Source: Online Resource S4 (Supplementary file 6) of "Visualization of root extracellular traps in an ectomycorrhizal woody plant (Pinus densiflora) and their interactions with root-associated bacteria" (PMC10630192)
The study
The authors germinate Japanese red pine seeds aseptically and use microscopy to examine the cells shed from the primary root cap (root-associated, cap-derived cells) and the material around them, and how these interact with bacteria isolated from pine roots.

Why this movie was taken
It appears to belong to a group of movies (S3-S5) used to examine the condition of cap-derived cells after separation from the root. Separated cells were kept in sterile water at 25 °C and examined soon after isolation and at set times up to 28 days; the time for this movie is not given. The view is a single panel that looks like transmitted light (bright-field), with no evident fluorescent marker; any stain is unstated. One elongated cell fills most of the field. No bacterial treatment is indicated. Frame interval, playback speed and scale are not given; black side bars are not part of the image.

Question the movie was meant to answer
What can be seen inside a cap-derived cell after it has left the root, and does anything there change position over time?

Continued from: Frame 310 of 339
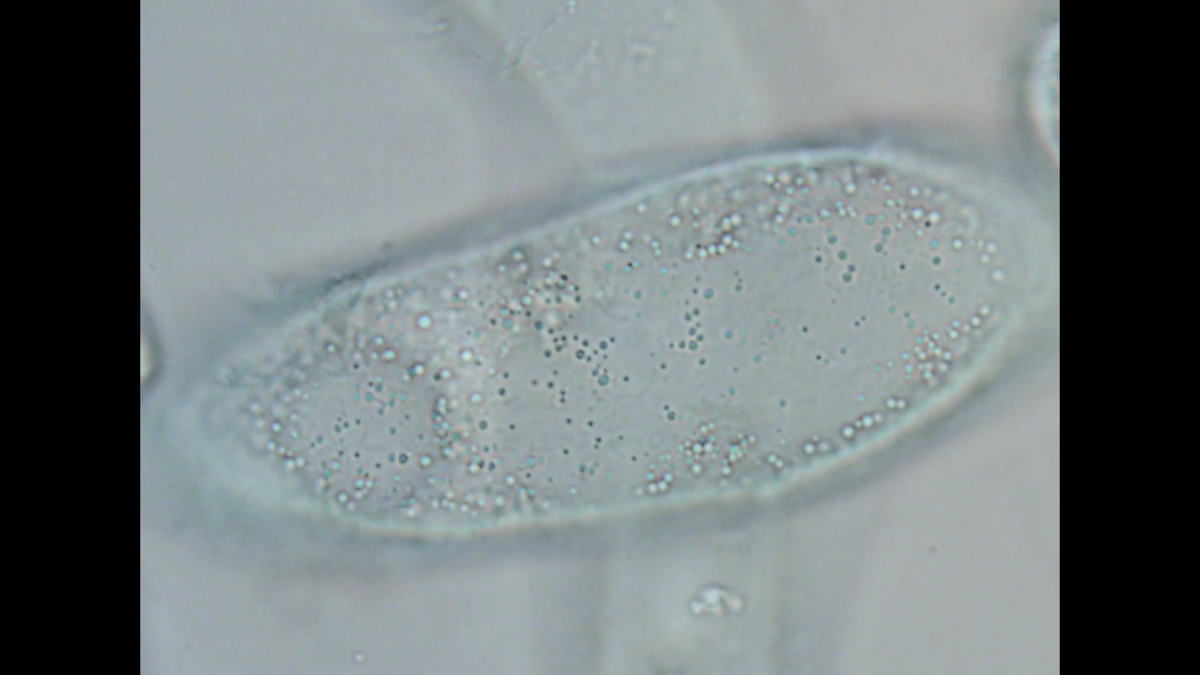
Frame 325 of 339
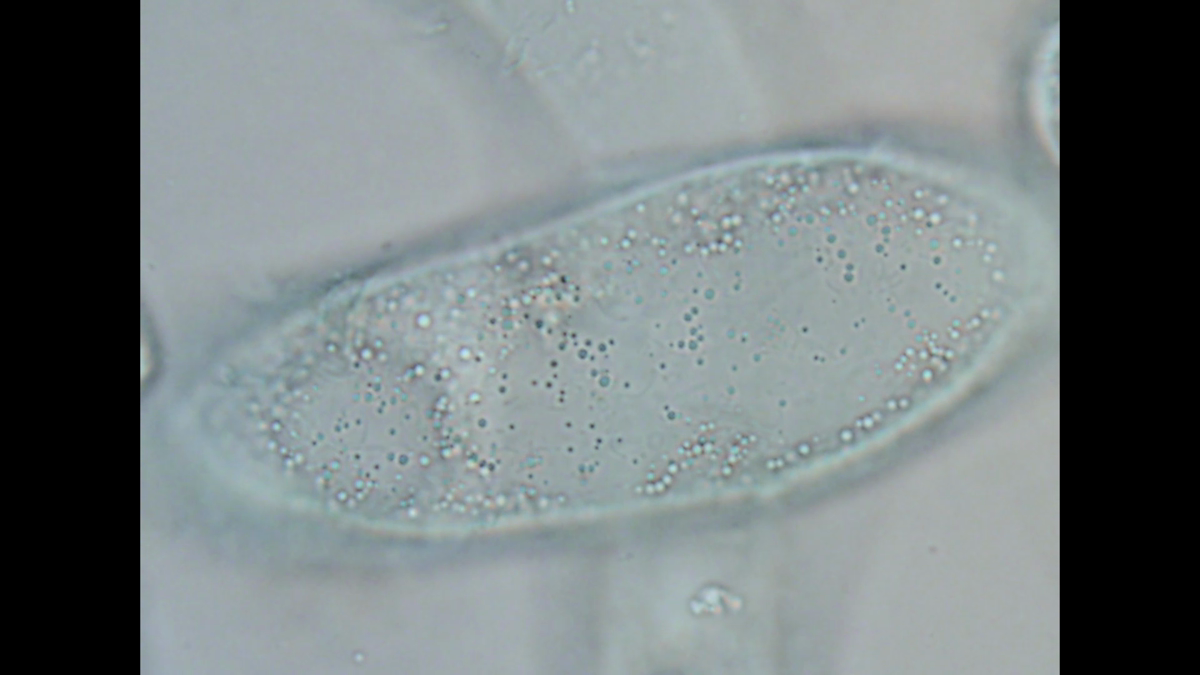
The cell sends a pale granule, lying at a different depth, along its lower wall underneath a larger one. The pale granule starts on the broad-end side of the larger one, is hidden behind it for a moment, and comes out on the other side heading toward the narrow end, about four diameters in all. The larger granule hardly moves. Two bodies at different depths sharing one stretch of wall, one travelling and one waiting, do not behave like a stream that sweeps everything along; a granule pulled along a track explains it better.

The row beside the rounded compartment refills at its lower end. A dark-gapped knot appears there early, and by the end granules trail from the rim obliquely into the crossing band. Filling and emptying of the same spot fits exchange within a pocket of fluid cytoplasm beside the vacuole lobe.

On the compartment's upper rim, granules that were spaced apart draw into a tight cluster around a bright-centred one from about midway and stay together. Along the lower margin of the broad middle, a compact group stretches into a looser oblique chain. The larger dark granule on the face and the largest pale granule in the band barely move.

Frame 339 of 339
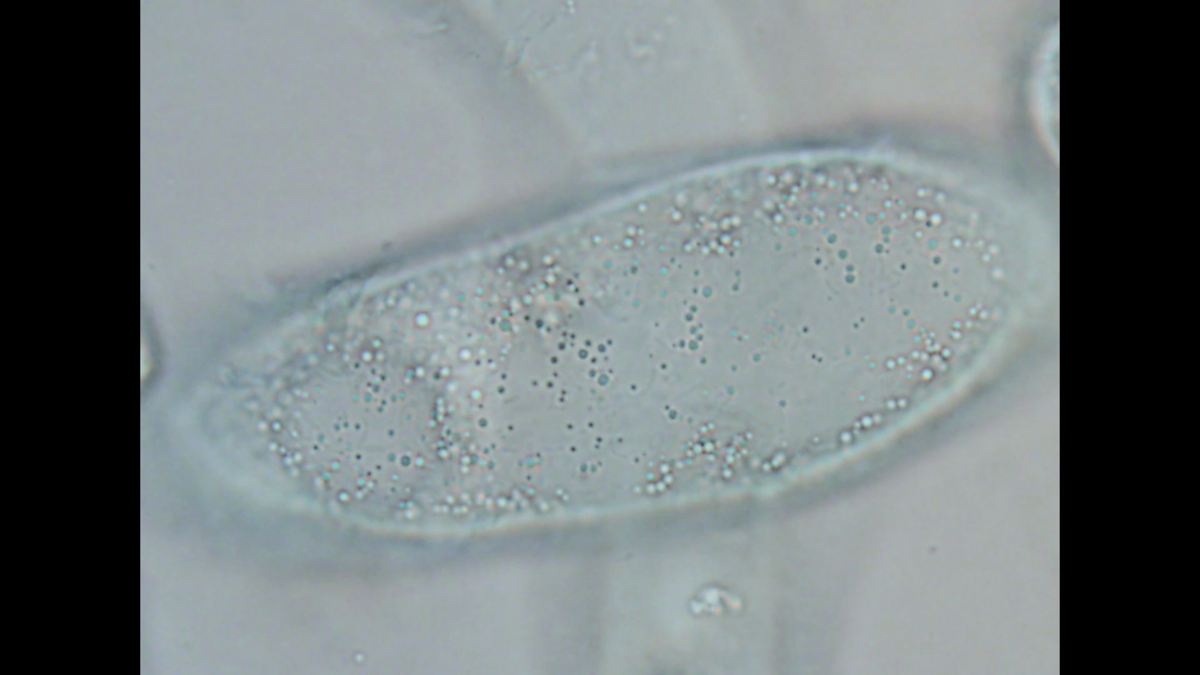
The cell ends the movie with another run along its lower wall. A large bright-centred granule leaves its place and travels between two and three diameters toward the narrow end until it meets a waiting pair, which makes a compact knot and widens the gap behind it. It goes the same way as earlier travellers there. Along the compartment's rim facing the crossing band, the granules that trailed obliquely into the band become less distinct as a line, while the upright row persists, and the cluster at the broad end spreads inward a little. The larger dark granule on the face and the biggest pale one in the band again barely move.

Over the movie, then, most granules jiggle in locally fluid cytoplasm, meeting without visible fusion, while a few make stop-and-go runs. Longer runs beside the upper margin mostly head toward the broad end and those beside the lower margin mostly toward the narrow end. Thermal motion gives no such preference, so weak actin-myosin transport in a living cell is the likeliest cause. Granule tracking with an actin or ATP inhibitor would test it, and survival would need a viability stain or plasmolysis test.

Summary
This detached pine cap cell keeps many small, probably lipid-rich granules in cytoplasm that seems to line the wall, bridge the cell and surround a rounded compartment, likely a vacuole lobe. The time scale is unknown, so times here are frame numbers. From frame 1 to 339 the wall outline stays whole and the contents do not collapse. Most granules only jiggle, and several groups in the broad middle kept their spacing throughout. The knot at the crossing band's lower end opened by 49, packed by 66, formed a chain by 253, thinned by 310 and refilled by 325, with no visible fusion. A few granules made stop-and-go runs of one to several diameters past still neighbours: one crossing the compartment's face (about 44–85), a larger one along its upper rim (97–114), a dark one leaving a chain (about 132–178), one toward the upper rim (225–258), and three along the lower wall (284–302, 307–325, 325–339). Longer moves beside the upper margin mostly went toward the broad end, those beside the lower margin mostly toward the narrow end. There was no bulk stream. Thermal jiggling with weak directed transport, probably actin-myosin, fits best.

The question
The movie answers largely. Inside the cell are numerous round granules, denser along the margins and in the crossing band than over the broad middle, and a rounded, granule-edged compartment toward the narrow end; frame 1 shows this. Granules do change position: compare the dark granule on the compartment's face in frames 138 and 178, or the row along the lower wall in frames 325 and 339. The neighbouring cell shifts by only a small fraction of a granule diameter and keeps its sharpness, and the two margins move oppositely, so drift and refocusing do not explain this. Unresolved are the granules' identity, where the nucleus lies, the true speed, and direct proof that motors drive the runs and that the cell is alive.

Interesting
1. The two margins carry granules in opposite directions, as a slow circulation would. In other plant cells, actin drugs stop directed travel of lipid bodies (PMC7073070) or leave only wobbling (PMC10346980), so these runs suggest the detached cell still has ATP and actin tracks. I am fairly sure of the runs and opposite senses, less sure of the motor. Tracking with latrunculin or azide would test it.

2. The largest pale granule in the crossing band crept about one and a half to two diameters toward the upper wall, mostly between frames 49 and 240, then held. It is one granule followed throughout; the cause could be slow cytoplasmic creep, weak transport or a random walk. Comparing it with its neighbours under the same inhibitors would separate these.

3. Granules touch repeatedly without visible fusion, and some neighbours of similar size stay put while one travels. If they are lipid droplets, a protein coat may keep this reserve dispersed, and the faint threads over the broad middle (frames 79 and 157) may tether or carry them. This is a guess; BODIPY staining, actin and ER labelling, and droplet sizing across the 28 days in water would help.

